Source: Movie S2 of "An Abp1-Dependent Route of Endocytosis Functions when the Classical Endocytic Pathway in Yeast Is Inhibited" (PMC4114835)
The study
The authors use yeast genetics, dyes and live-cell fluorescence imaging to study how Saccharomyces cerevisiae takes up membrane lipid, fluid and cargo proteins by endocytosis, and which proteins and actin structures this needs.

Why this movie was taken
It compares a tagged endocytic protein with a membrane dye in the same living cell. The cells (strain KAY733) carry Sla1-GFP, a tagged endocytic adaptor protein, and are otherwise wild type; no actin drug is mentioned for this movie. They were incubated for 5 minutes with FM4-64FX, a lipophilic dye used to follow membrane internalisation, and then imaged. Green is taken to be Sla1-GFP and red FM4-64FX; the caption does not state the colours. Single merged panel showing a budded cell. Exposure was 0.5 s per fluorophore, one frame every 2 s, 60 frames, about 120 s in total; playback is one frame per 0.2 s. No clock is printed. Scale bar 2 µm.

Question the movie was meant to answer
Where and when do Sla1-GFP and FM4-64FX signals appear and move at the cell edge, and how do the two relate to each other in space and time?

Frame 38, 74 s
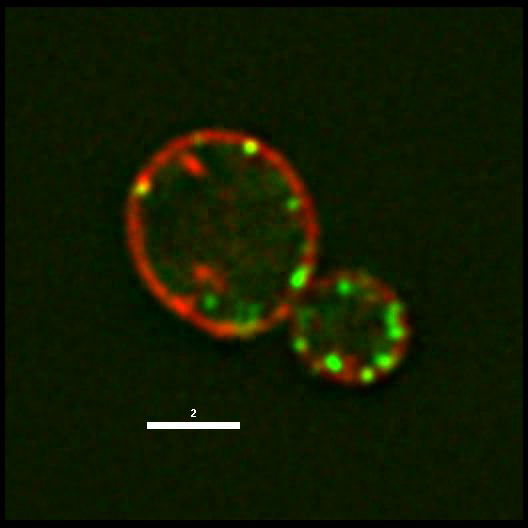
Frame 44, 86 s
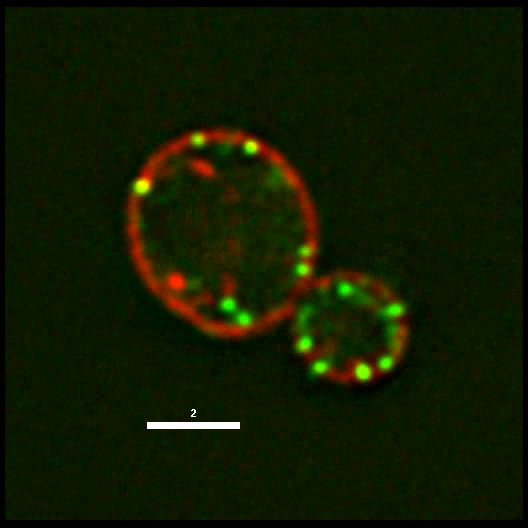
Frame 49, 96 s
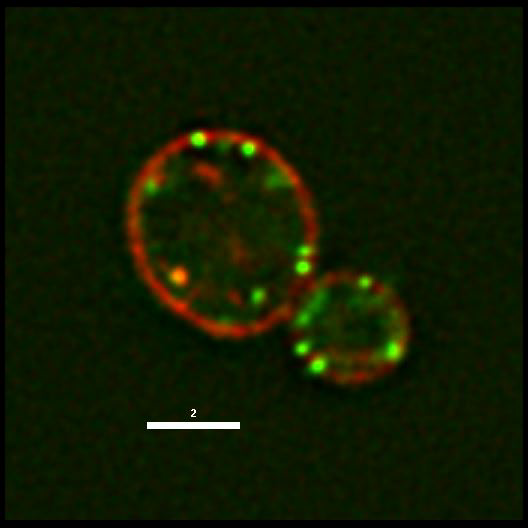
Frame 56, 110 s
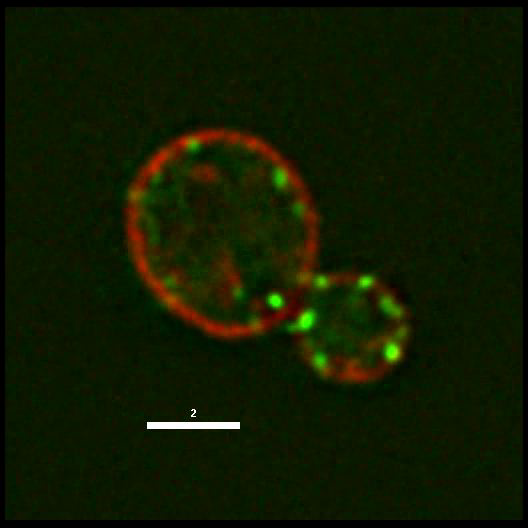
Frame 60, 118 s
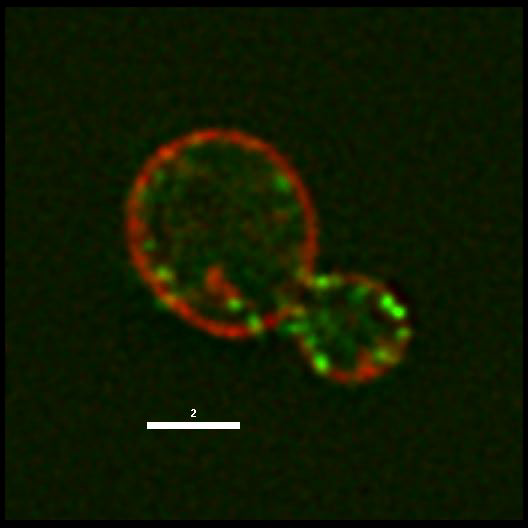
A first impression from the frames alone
A bright Sla1 structure lies well inside the outline, drifts about 1 µm and lasts about 30 s. Seen: Sla1 spots appear about 0.5 µm inside the membrane at 80-84 s. One drifts neckward, becomes brightest around 100-110 s, then vanishes within a few seconds. Known: Sla1 normally leaves within seconds once a patch moves inward, so a long-lived bright mobile spot is unusual in wild type. Inference: options are coat on a mobile membrane fold, coat kept on a tubule or endosome, a cytosolic coat or actin assembly, several successive patches, or an ordinary patch on tilted cortex coming through focus. Sharpening with brightness could support the focus explanation.

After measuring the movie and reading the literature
Endocytic coat spot lingers inside one yeast
In one yeast cell with no known endocytic defect, one bright spot of the coat protein Sla1 starts about 0.6 µm inside the cell outline, drifts about 0.7 µm toward the bud neck, brightens and vanishes over about 24 seconds; no depth information was recorded, so a spot on the upper or lower surface cannot be excluded.

One limit comes first: there is no z-stack, so the test that would place this spot in depth cannot be run, and the finding rests on one clear track in one cell.

Sla1 helps build the coat at yeast endocytic sites. It gathers at the surface, moves inward briefly and is stripped off. The first reader saw a Sla1 spot apparently living well inside the mother cell.

The core is visible. In 13 of 13 frames (46-58, 24 s) a sharp green spot drifts 0.73 µm toward the neck. It starts about 0.6 µm inside the dye-labelled outline, stays deeper than 0.45 µm for about 16 s, and ends within 0.3 µm of the neck-side membrane. It has the largest extent and step of 20 long mother tracks. The earlier part of the claimed track fails: frames 41-45 show one or two spots, large jumps and a streak.

Could it be an ordinary patch on the upper or lower surface? Its width matches in-focus cortical spots (about 100 against 110 nm) and stays constant while it brightens, then fades. Unclipped pixels confirm the brightening, and simulation shows that clipping would not hide blur. No strong spot lies deeper than 0.9 µm, arguing against a general view of upper or lower cortex. Against the internal reading, the rise and fall looks like a normal patch and it is brightest while approaching the outline. I leave this rival about 28%.

An endosome ride is not shown. Red structures lie near it, and two other late inner spots seem to touch red membrane, but the same places are equally red at other times.

Movie S1 gives no repeat (0 of 1), though it is a weak control. Short inner spots recur at frames 15-20 and 55-60 of the main movie.

The source paper's only figure of this experiment, Fig 1B, follows cortical sites on the upper half of the mother and does not mark the inner spot. In the nearest published work, wild-type Pan1 vesicles travel about 0.4 µm in 4.6 s, while a Pan1 phosphorylation mutant keeps them over 30 s. Sla1 normally starts leaving during invagination. What is left as new is a longer stay, with brightening, in one unmutated cell. The cause is untested: slow uncoating is the ordinary reading, and recruitment on internal membrane the more novel one. A z-stack with Abp1 and an endosome marker would decide.

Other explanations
1. Ordinary patch on upper, lower or neck-tilted cortex: about 28%. For: patch-like rise and fall, brightest while approaching the outline, no z data. Against: in-focus width unchanged while depth changes; 0.75 µm extent against at most 0.53 in the other 19 long tracks.
2. Successive patches linked as one: about 10% for frames 46-58 (no gap, steps 0.04-0.16 µm); likely for the full frames 41-58.
3. Coat riding on or tethered to an FM4-64 endosome (a sub-case of the internal reading): not shown. A dim red spot lies 0.33-0.56 µm away in most frames 47-57 (x correlation 0.93, but step correlation 0.31, n=11, candidates chosen by nearness). Two other late inner spots touch red structures by eye. Time-shifted controls are negative: fractions at least as red 0.34, 0.31, 0.53 for three late spots and 0.07 for an early one.
4. Noise, compression or bleed-through: excluded for the green spot. Ring texture in red under it looks like compression.
5. Uncoating defect caused by tag, dye or illumination: untested.

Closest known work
PMC4775215 (opened): nearest. Wild-type Pan1-mCherry vesicles stay on actin cables about 4.6 s and move about 0.4 µm after internalisation; in pan1-18TA many stay over 30 s and move over 3 µm, with endosome co-movement rarely seen in wild type. Same: internal coat-labelled structure that drifts. Differs: Sla1, no mutation, 24 s in view, 0.73 µm, no actin marker. Left as new: only the duration and the brightening inside one unmutated cell.
PMC8628263 (opened): about 85% of wild-type Pan1 patches internalise along cables; Prk1 inactivation gives stable vesicle-cable association. No long-lived inner Sla1 in wild type in passages read.
PMC4357291 (opened): Sla1 starts disassembling during invagination, which makes bright late inner Sla1 unexpected.
PMC4114835 (source, opened): not described.
Huckaba 2004, Toshima 2006 and Sekiya-Kawasaki 2003: seen only as citations, not opened; they may hold closer wild-type examples.

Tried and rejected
Endosome association: same-depth random positions gave a modest excess of red (median 121 against 91) but the stricter same-place, other-time control removed it. Co-movement with the trailing red spot: step correlation 0.31, n=11. Focus sweep: no width-brightness relation; simulation shows clipping does not hide a width change. First outline fit had a wrong centre and failed; redone in checks. Sla1-mRFP detections in Movie S1 were largely noise at the first threshold and isolated at the second. The broad upper-right inner track (frames 7-16) is not counted as a repeat. The 41-58 single track was rejected for identity jumps.

